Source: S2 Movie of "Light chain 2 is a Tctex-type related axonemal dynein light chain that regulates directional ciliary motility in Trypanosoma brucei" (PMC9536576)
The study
The authors use RNAi and overexpression in procyclic-form (insect-stage) T. brucei to test what a putative dynein light chain, TbLC2, does in the cell's single motile cilium. In some lines they also knock down FLAM3, a protein that helps keep the cilium attached to the cell body. They measure growth, swimming and ciliary beating.

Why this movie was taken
It is part of the description of the optical tweezer assay used to measure beat frequency. One uninduced cell (RNAi not switched on; the caption does not name the line) is held by a single-beam 1064 nm laser trap about 3 µm above the surface of the motility chamber. A companion movie shows a cell trapped 70–100 µm above the surface. Wide-field transmitted-light microscopy, 60x objective, no fluorescent marker, single panel. Recorded and played at 45 frames per second, 180 frames; the printed clock runs from 0.000 to 3.938 s. Scale bar 10 µm. The trap position is not marked in the frames.

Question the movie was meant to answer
How do the body and cilium of a trapped cell move when it is held close to the glass?

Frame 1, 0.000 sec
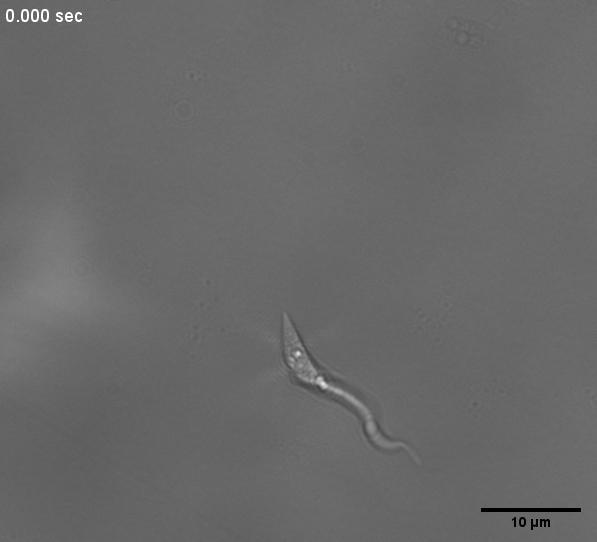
This is a single procyclic *Trypanosoma brucei*, a tapered cell stiffened by a subpellicular cage of microtubules. From other work, its one cilium leaves a pocket in the posterior half and runs forward along the body, held by an attachment zone with FLAM3 on its ciliary side (PMC4541047), with only its tip free. Axonemal dyneins slide the doublets to make bends, and a paraflagellar rod lies alongside. Bends normally start at the tip and travel to the base, pulling the cell along tip-first; base-to-tip beats also occur and help it reorient (PMC6737910). Because the cilium is fastened down, each bend also deforms and twists the body.

The laser trap opposes swimming, so ciliary work should appear as bending and rotation in place. About 3 µm from the glass, a cell roughly 20 µm long may also meet extra drag or touch the surface.

The cell is intact, with a broad, granular posterior and a slender anterior. The anterior already carries an S-shaped curve that tightens toward the thin tip, consistent with an active beat, although one frame cannot show its direction or frequency. A faint, fringed X-shaped flare crosses the posterior about halfway between its tip and the refractile narrowing; it is probably scattered trap light, which would place the trap there. The bright spot at the narrowing itself is probably granules or a fold seen edge-on.

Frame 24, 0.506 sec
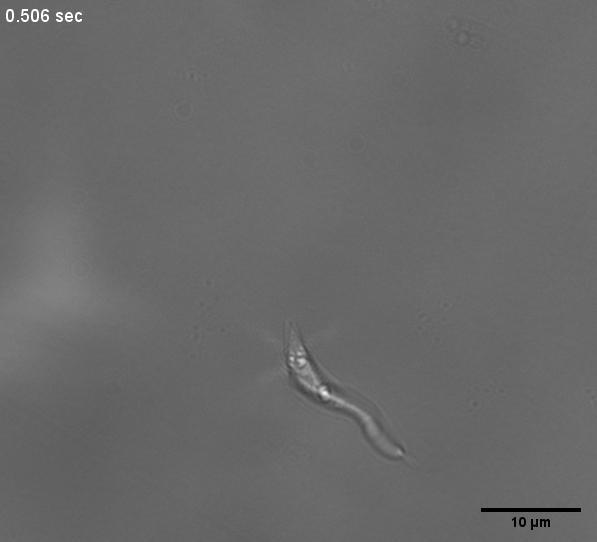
The cilium beats forward, from tip to base, while the trap holds the cell nearly in place. In successive frames each bend arises near the tip and moves toward the body, and the anterior repeats its shape after about 88 ms or slightly less, so the beat runs at 11–12 Hz. Other studies report about 15–20 Hz for this beat in *T. brucei* (PMC6737910); trap load, wall drag or this cell's own pace could explain the difference. Dynein-driven work goes mostly into bending: the body shifts only about 0.6–0.9 µm toward its anterior end and keeps its heading. The thick posterior barely flexes, probably because its larger microtubule cage resists bending, while the slender anterior follows the attached cilium.

The beat is three-dimensional. The free ciliary tip extends in the focal plane once in every beat (for example at 0.176, 0.264 and 0.440 s) and is foreshortened to a bright point or pale loop in between, so the tip probably turns along the viewing axis each cycle. From about 0.37 s the loop grows more obvious, the posterior end blurs and its bright spots change, so the body has tilted, rolled or both. Glass contact is not evident.

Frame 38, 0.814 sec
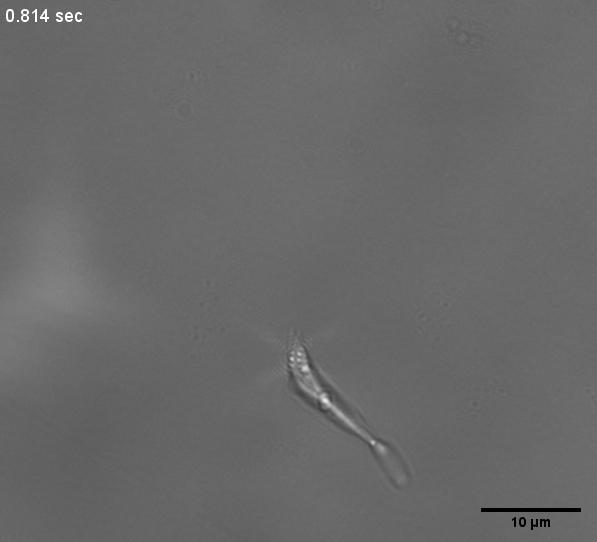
The cilium keeps up its forward, three-dimensional beat, while the trapped posterior reorients more slowly. Once per beat the anterior becomes a straight, narrow form ending in a pale loop (0.550, 0.638, 0.726 and 0.814 s), and between loops it passes through an S-curve with the free tip extended (0.528 and 0.770 s). These shapes return every 88 ms or slightly sooner, about 11–12 Hz, as expected of cyclic dynein-driven bending. Bends and the bright points where the distal body crosses focus both move from the tip toward the body, so the beat remains tip to base. The loop is probably the distal body and cilium bent out of the focal plane; it need not be detached cilium. Because the sideways swing is small, most of the stroke now probably points along the viewing axis.

The posterior bright spots gradually change arrangement and the posterior tip fades by 0.814 s, supporting continued tilt, roll or both. Beat torque could cause this, as could the trap, which tends to align elongated objects with its beam. The cell still advances less than 1 µm, and glass contact remains unproven.

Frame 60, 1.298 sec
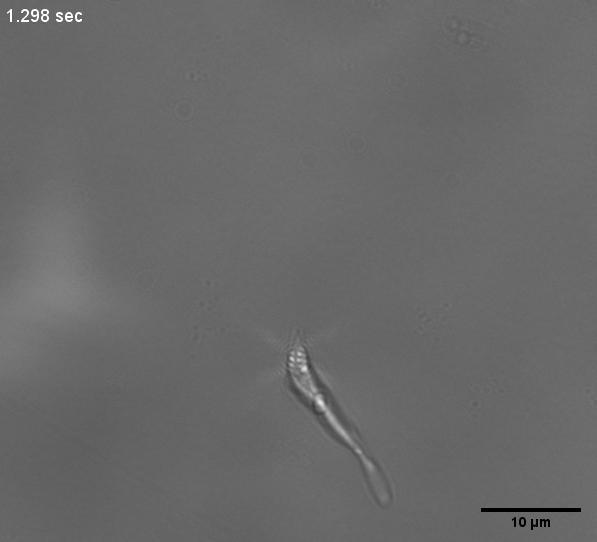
The cell pivots slowly about its posterior while the cilium keeps beating forward. The pattern inside the posterior barely changes, but the refractile narrowing shifts about 0.5 µm and the anterior tip about 2 µm sideways, leaving the body straighter. This fits a trap near the posterior bright spots. The net swing probably comes from uneven beat forces, although trap torque or drag near the glass could contribute.

The beat itself does not pause. The distal loop forms and opens once per cycle (0.902, 0.990, 1.056, 1.144, 1.232 and 1.320 s), with the free tip extended in between, at about 11–12 Hz. Bends still travel from tip to base, but they sweep little within the focal plane, so the stroke remains mostly along the viewing axis.

The earlier posterior tilt or roll has largely paused. The regular bright rows in the posterior lie where the fixed flare crosses it, so they may be interference of trap light with the cell more than granules, which makes them weaker evidence of rotation.

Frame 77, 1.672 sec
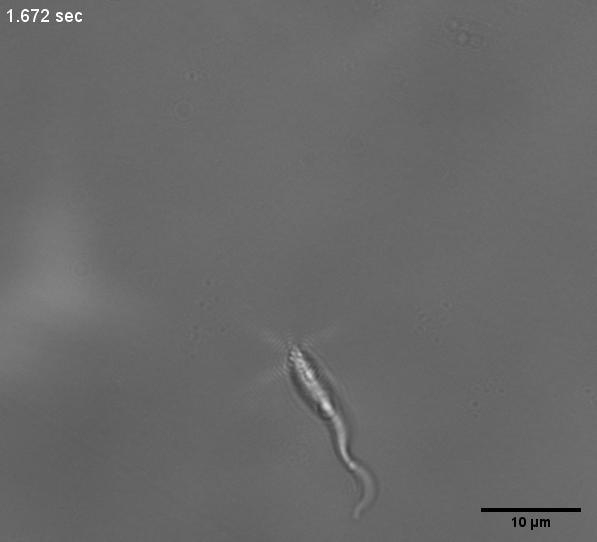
The body rolls about its long axis, and the forward beat swings into view with it. Until about 1.5 s the beat shows mostly as a distal loop, with the tip extended once per cycle (1.342, 1.430, 1.518 and 1.606 s, an 88 ms rhythm near 11 Hz). After that the anterior traces full S-waves within the focal plane, and its sideways swing more than doubles by 1.672 s. Over the same time the posterior's curve flattens until the body looks slim and straight, as if its bend were now seen edge-on. The two changes together favour a roll that brings the beat plane into the focal plane over a real rise in bending amplitude. Bends continue to travel from tip to base.

The body also shifts along its length. The narrowing moves about 0.5 µm farther from the bright spots, and the visible posterior tip draws in toward them by more than 1 µm. The forward beat may be pulling the cell through the trap, although tilt could hide part of the tip. Unequal beat torque could drive the roll, as could trap alignment or drag near the glass. Nothing shows glass contact.

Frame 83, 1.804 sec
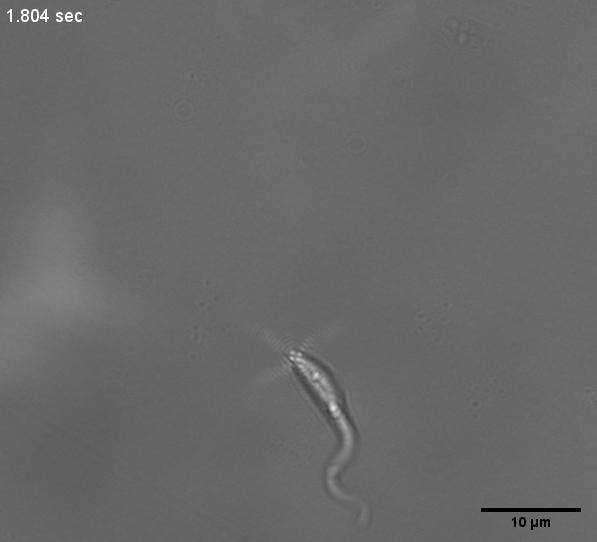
The cilium keeps its forward, tip-to-base beat, and the rolled cell now presents nearly the whole stroke in the focal plane. A bend to one side forms near the tip and moves about 2–3 µm toward the body every 22 ms, reaching the thicker part of the cell as the opposite bend follows it. The anterior repeats its shape after about 88 ms (1.672 and 1.760 s, 1.694 and 1.782 s, 1.716 and 1.804 s), or about 11 Hz, much as before. The bends look far deeper than when the distal loop was present, but the unchanged rhythm suggests a turned beat plane more than a stronger beat.

Waves in this direction normally pull a cell tip-first. The narrowing does advance another 0.5 µm or so from the bright spots, while the visible posterior end hardly moves, so the trap is probably balancing most of that pull. Bends flatten at the stiffer body, which mainly sways. The posterior spots also regroup and the flank opposite the original convex side begins to bulge, so the slower roll continues. Nothing shows glass contact.

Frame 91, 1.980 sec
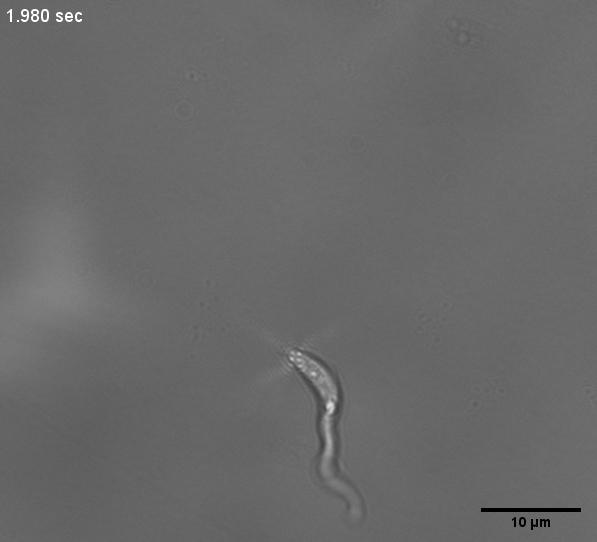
The cilium sustains its tip-to-base beat while the body rolls further around its held posterior. Bend positions again recur after about 88 ms (1.804 and 1.892 s, 1.826 and 1.914 s, 1.870 and 1.958 s), near 11 Hz. This points to steady dynein-driven bending under load, although one cell cannot separate the effects of trap and wall.

The posterior half goes from nearly straight to a wider crescent, and that crescent is now convex on the flank opposite to the one that bulged at 0.000 s. A stiff, curved body seen from its other side would look like this, so the cell has probably rolled well past edge-on; active bending to the other side is a less likely alternative. Over the last cycle the anterior bends become shallower and their distal parts blur, as expected if the same roll carries the beat plane out of the focal plane. The narrowing also shifts back about 0.4 µm. The visible posterior end stays within the same cluster of bright spots, where the fixed flare crosses, strengthening the case for trapping there.

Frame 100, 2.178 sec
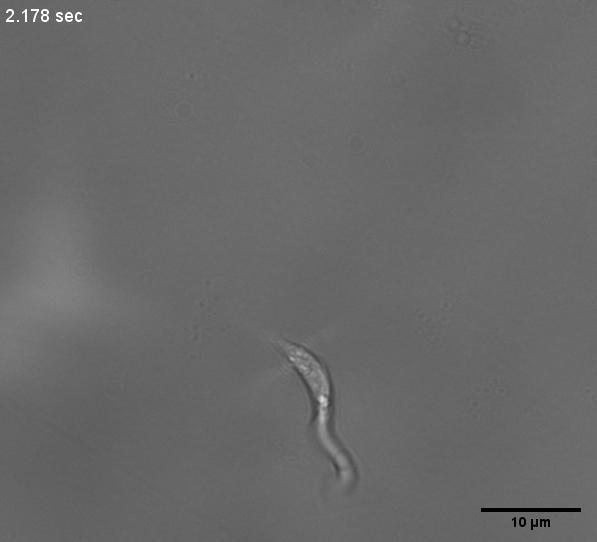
The cell shifts backward by about 1 µm while its cilium keeps beating forward. The refractile narrowing moves toward the posterior, mostly after 2.07 s, and a tapered posterior end emerges beyond the bright spots, which stay nearly in place as they dim and regroup. The trap is therefore probably near those spots, with the body sliding and tilting through it. The posterior end emerges farther than the narrowing retreats, so part of the change is probably the tip coming into focus. Trap forces on the elongated body could drive this, and the blunt posterior end seen until now was probably not the true end.

Bends still run tip to base, advancing roughly 2 µm between 2.046 and 2.068 s, so the backward shift is not explained by a switch to base-to-tip beating. Shapes again recur after 88 ms (2.024 and 2.112 s, 2.090 and 2.178 s), supporting about 11 Hz. The sideways swing of the anterior keeps shrinking and its distal end fades into blur, consistent with the beat plane turning back out of the focal plane.

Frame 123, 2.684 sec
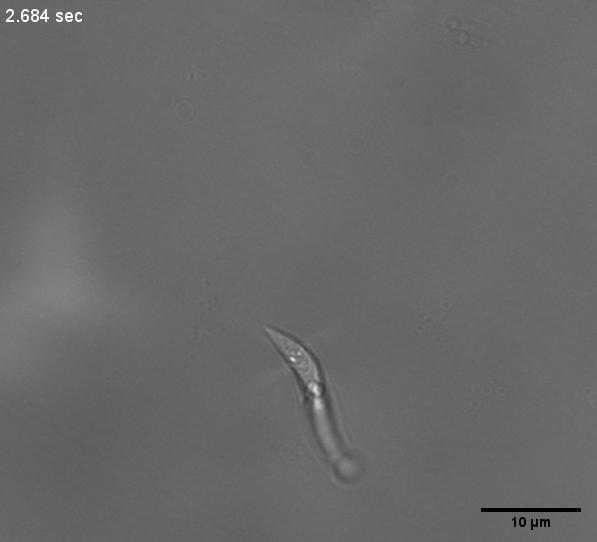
The cell slides and tilts further through the trap, posterior end first, while the cilium keeps its forward beat. The narrowing moves about 1.3 µm backward and the posterior end becomes a sharp taper, as the anterior blurs and ends in a pale, rounded tip. The body is probably seesawing, its posterior rising or sinking into focus as the anterior leaves it. Two bright spots stay in place while the body shifts around them, strengthening the case for a trap there. They may be dense granules, such as acidocalcisomes, held by the laser, but the fixed flare crossing the same place makes an optical effect more likely.

The anterior bends little within the focal plane, yet bright in-focus segments run along it from the tip toward the body in every cycle, so the stroke is still tip to base and mostly along the viewing axis. The pale, rounded tip is probably the distal end pointing along that axis; it returns at about 2.28, 2.38, 2.48, 2.57 and 2.67 s, roughly every 99 ms. The beat has therefore slowed slightly, to about 10 Hz. Trap alignment, beat torque or wall drag could each cause the tilt; glass contact remains unproven.

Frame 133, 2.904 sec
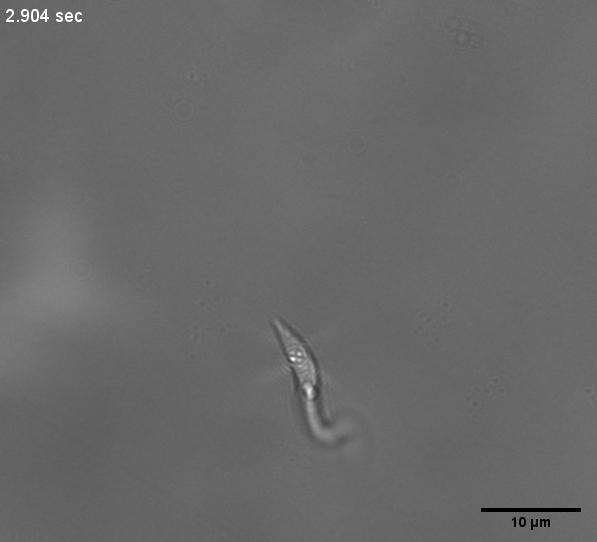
The cilium keeps its tip-to-base beat, and its bends swing back into the focal plane as the held body rolls. One bend can be followed between 2.838 and 2.860 s as it moves about 2 µm toward the refractile narrowing. Similar phases recur after 88–110 ms, so the rate stays near 10 Hz, as just before. Each bend looks sharper than its counterpart one cycle before, ending in the strong distal hook at 2.904 s. The posterior crescent straightens over the same cycles. As before 1.8 s, deep bends appear just when the body's curve is seen edge-on, which favours rotation of the beat plane into view over a larger amplitude.

Between 2.860 and 2.904 s, the posterior tip and the narrowing move in opposite directions, while the bright spots between them stay in place. This seesaw strongly supports a trap near those spots. Drag on the deeply bent anterior probably supplies the torque, though trap alignment may contribute. The anterior remains out of focus, and glass contact is still unproven.

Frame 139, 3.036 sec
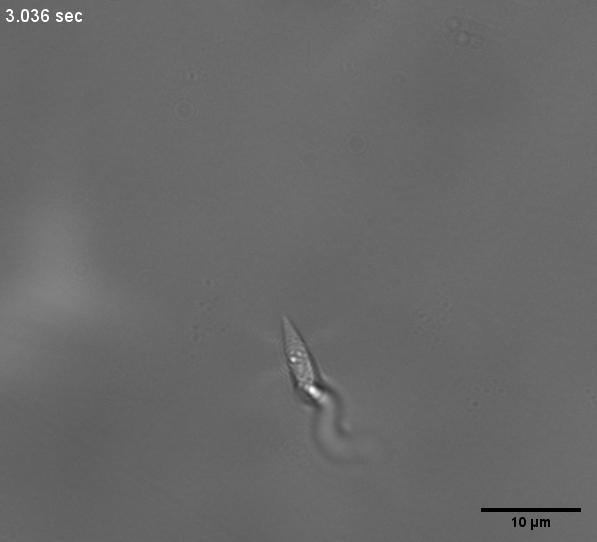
The cilium drives deep bends from tip to base, slightly faster than in the last few cycles. A distal hook lies roughly 6 µm beyond the refractile narrowing at 2.970 s, 4 µm at 2.992 s and 3 µm at 3.014 s, then reaches it by 3.036 s as another hook forms behind. Similar phases recur after 88 ms (2.926 and 3.014 s), with 3.036 s slightly further through the cycle than 2.948 s. This gives about 11 Hz or a little more, so the dip to about 10 Hz was brief.

Each arriving bend swings the narrowing sideways by about 0.5 µm and stretches its bright spot along the bent segment, which favours a fold or curved surface over granules there. The posterior tip drifts almost 1 µm sideways and the crescent of the body has given way to a straight outline, while the trap-region spots stay put but fade unevenly. The cell is therefore probably still pivoting and rolling at the trap. The cilium's persistent blur suggests it lies above or below the focal plane; glass contact is unproven.

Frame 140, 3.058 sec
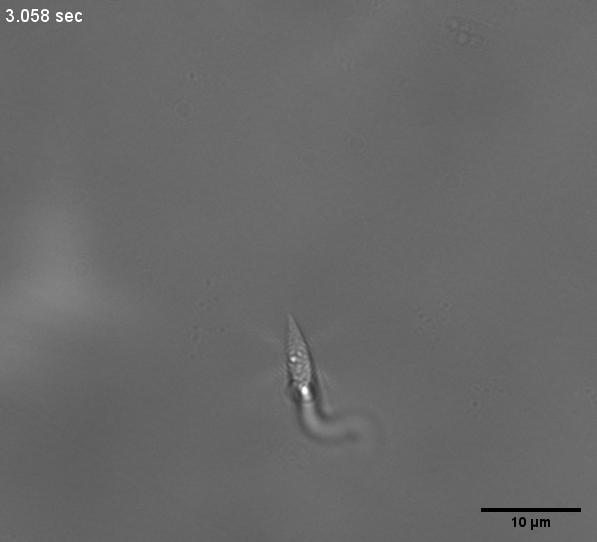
The cilium's next bend travels toward the body as the one before it dies out at the stiffer posterior, so the tip-to-base beat continues. The bend that had reached the refractile narrowing at 3.036 s has largely flattened. The opposite bend behind it moves from roughly 5–6 µm to 3–4 µm beyond the narrowing in 22 ms, a pace similar to earlier bends. A faint curve near the tip is probably the next reversal.

The held body tips back in response. The narrowing swings about 0.8 µm to one side and the posterior tip about 0.5 µm to the other, while the bright spot between them stays put, further supporting a trap nearby. The part ahead of this spot turns more than the part behind it, so the body probably flexes as well as pivots, although roll could contribute. The bright patch at the narrowing shortens and realigns with the straightened segment, again suggesting a curved surface or fold. One frame cannot refine the frequency.

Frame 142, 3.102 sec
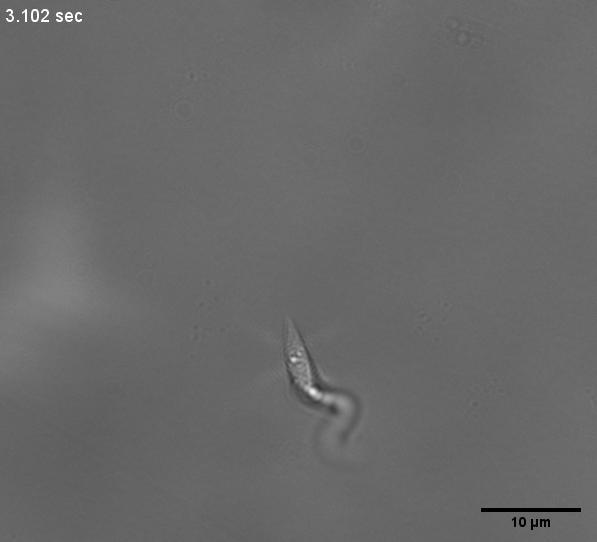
The cilium completes about half a beat, passing one bend into the body while the opposite bend takes its place. The leading bend starts about 4 µm beyond the refractile narrowing at 3.058 s, is closer at 3.080 s and reaches the narrowing by 3.102 s. The reversal behind it follows to about 4 µm out, and another faint curve appears near the tip. Roughly mirror-image shapes 44 ms apart imply a full beat of about 88 ms, again near 11 Hz. Bending to alternate sides probably reflects dynein activity switching between opposite sides of the axoneme.

The body swings back as this bend arrives. The narrowing moves about 0.9 µm sideways, reversing its previous swing, while the posterior tip shifts slightly the other way and the trap-region spots hold still. This back-and-forth rocking argues that beat forces, more than steady trap alignment, drive the fast pivot. Much of the distal cilium remains out of focus, and glass contact is unproven.

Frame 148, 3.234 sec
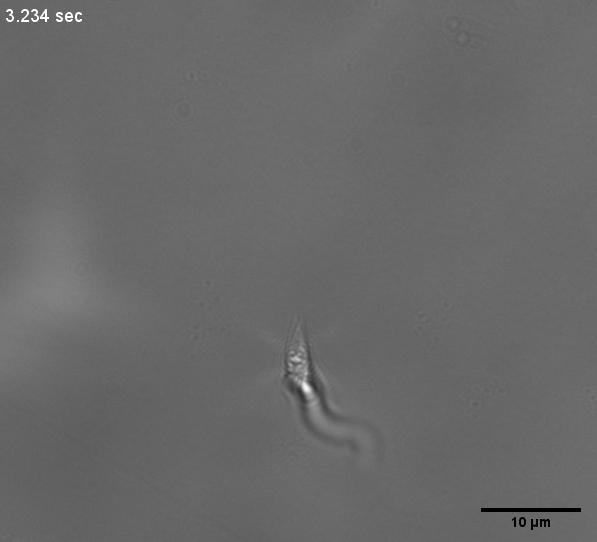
The cilium keeps a very regular tip-to-base beat while the trapped body slowly rolls or tilts beneath it. Bend shapes recur almost exactly after 88 ms (3.102 and 3.190 s, 3.124 and 3.212 s, 3.146 and 3.234 s), again giving about 11 Hz. One bend moves from roughly 6 µm to 3 µm beyond the refractile narrowing between 3.168 and 3.212 s. Such repeatability suggests that dynein activity alternates steadily even as the body's orientation changes.

The body does not return to the same state with each beat. Between the matching phases at 3.146 and 3.234 s, the posterior tip shifts about 0.5 µm sideways and the narrowing slightly the other way, so a slower pivot underlies the rocking. The posterior tip also fades and the two trap-region spots give way to broader bright rows, as expected if roll or tilt changes its focus. That weakens my suggestion that those spots were granules held by the laser. Glass contact remains unproven.

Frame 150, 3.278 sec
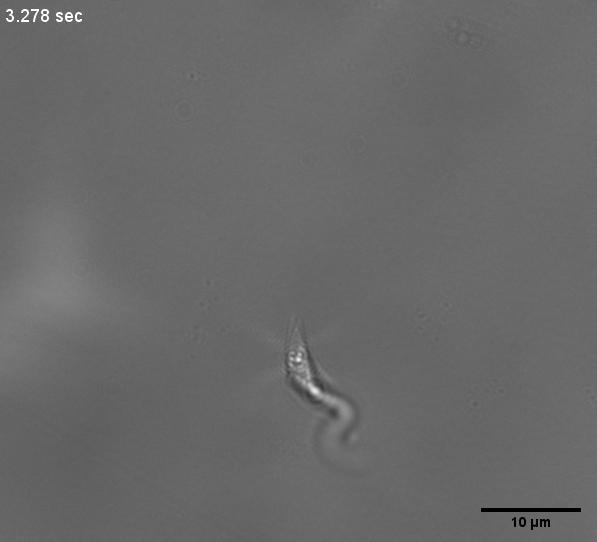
The cilium passes another half beat from tip to base, handing one bend to the body and bringing the opposite bend in behind it. The leading bend starts about 3 µm beyond the refractile narrowing and has reached it by 3.278 s. The next bend moves from roughly 8–9 µm to 7 and then 4 µm out, sharpening into a hook on the way, with a fainter reversal behind it. Near-opposite shapes 44 ms apart again fit about 11 Hz. The sharpening may mean continued doublet sliding increases the curvature as the bend travels, or that the bend rotates into view.

As the leading bend arrives, the narrowing swings about 0.9 µm sideways and the posterior tip shifts slightly the other way, so the body still rocks about the trap. A compact pair of bright spots returns there within this half beat. The change I linked to slow roll may therefore partly reflect tilting within each beat. Glass contact remains unproven.

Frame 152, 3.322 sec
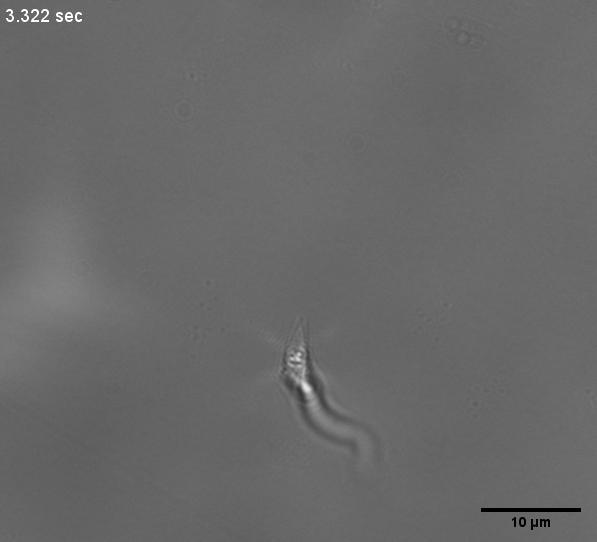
The cilium completes another half beat from tip to base, and the trapped body rocks back as the bend runs into it. The hook bend, about 4.5 µm beyond the refractile narrowing at 3.278 s, is roughly 2.5 µm away at 3.300 s and has flattened into the narrowing by 3.322 s. The opposite bend then lies about 4 µm out, with a new reversal about 8 µm out, again fitting about 11 Hz.

The narrowing swings about 0.8 µm sideways, roughly a quarter of it by 3.300 s and the rest by 3.322 s, so most of the swing follows the bend's arrival at the stiffer body. The posterior tip drifts about 0.4 µm the other way over both frame intervals, and the bright spots between them regroup in place, supporting a pivot at the trap.

The anterior curves are now broader than the earlier hook and more distinct toward the tip. Dyneins may be producing less curvature at this phase, or the three-dimensional beat may be turning the bends relative to the focal plane.

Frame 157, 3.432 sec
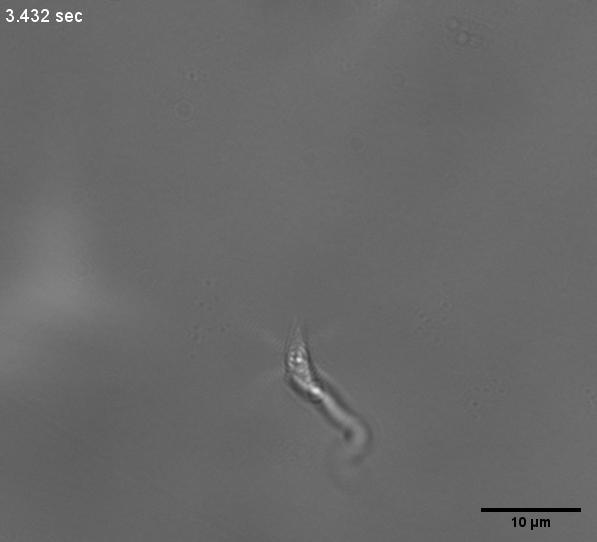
The cilium completes just over one more tip-to-base beat, with bends to one side consistently tighter than those to the other. A reversal about 7 µm beyond the refractile narrowing at 3.322 s sharpens into a hook and moves to about 5 µm at 3.366 s and 2.5 µm at 3.388 s, flattening into the body by 3.410 s. The opposite bend following it stays broad. Shapes recur after 88 ms (3.322 and 3.410 s, 3.344 and 3.432 s), again near 11 Hz.

The broader curves I noted at 3.322 s are therefore a phase of each beat, not a loss of bending. The asymmetry could come from unequal dynein activity on the two sides of the axoneme, from the stiff paraflagellar rod, or from viewing a three-dimensional beat in projection.

The trapped body still rocks: the narrowing swings about 0.6 µm sideways between 3.410 and 3.432 s, while the posterior bright spots regroup in place. Glass contact remains unproven.

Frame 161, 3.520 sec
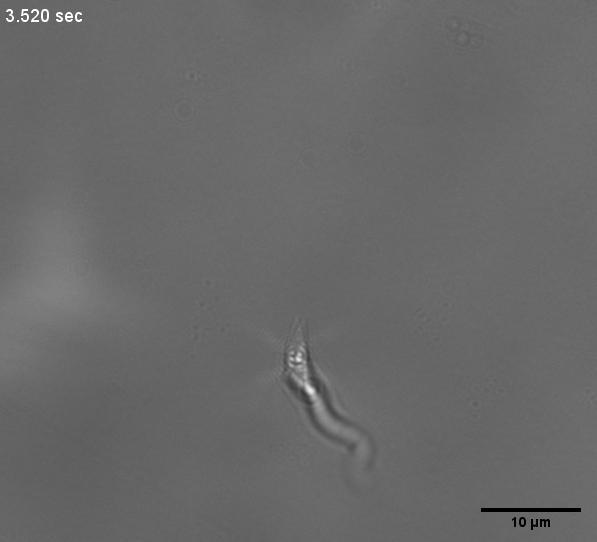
The cilium drives another tip-to-base beat, but this cycle is not quite complete after 88 ms. The hook bend, about 6.5 µm beyond the refractile narrowing at 3.432 s, is near 5 µm at 3.454 s and 3.5 µm at 3.476 s, broadening as it comes, and has merged into the body by 3.520 s. The opposite bend follows to about 4 µm out, and a new hook forms about 7.5 µm out, slightly farther than the previous hook at 3.432 s. This looks more like the phase at 3.410 s, so the cycle probably lasted between 88 and 110 ms, or about 9–11 Hz. Slower dynein-driven bend propagation or a change in the beat plane could explain this; one cycle cannot show sustained slowing.

The narrowing swings back about 0.5 µm, starting as the bend approaches the stiffer body and finishing by 3.498 s. The posterior end and bright cluster hold position while the spots within it regroup, again fitting a trapped posterior that rocks slightly. Glass contact remains unproven.

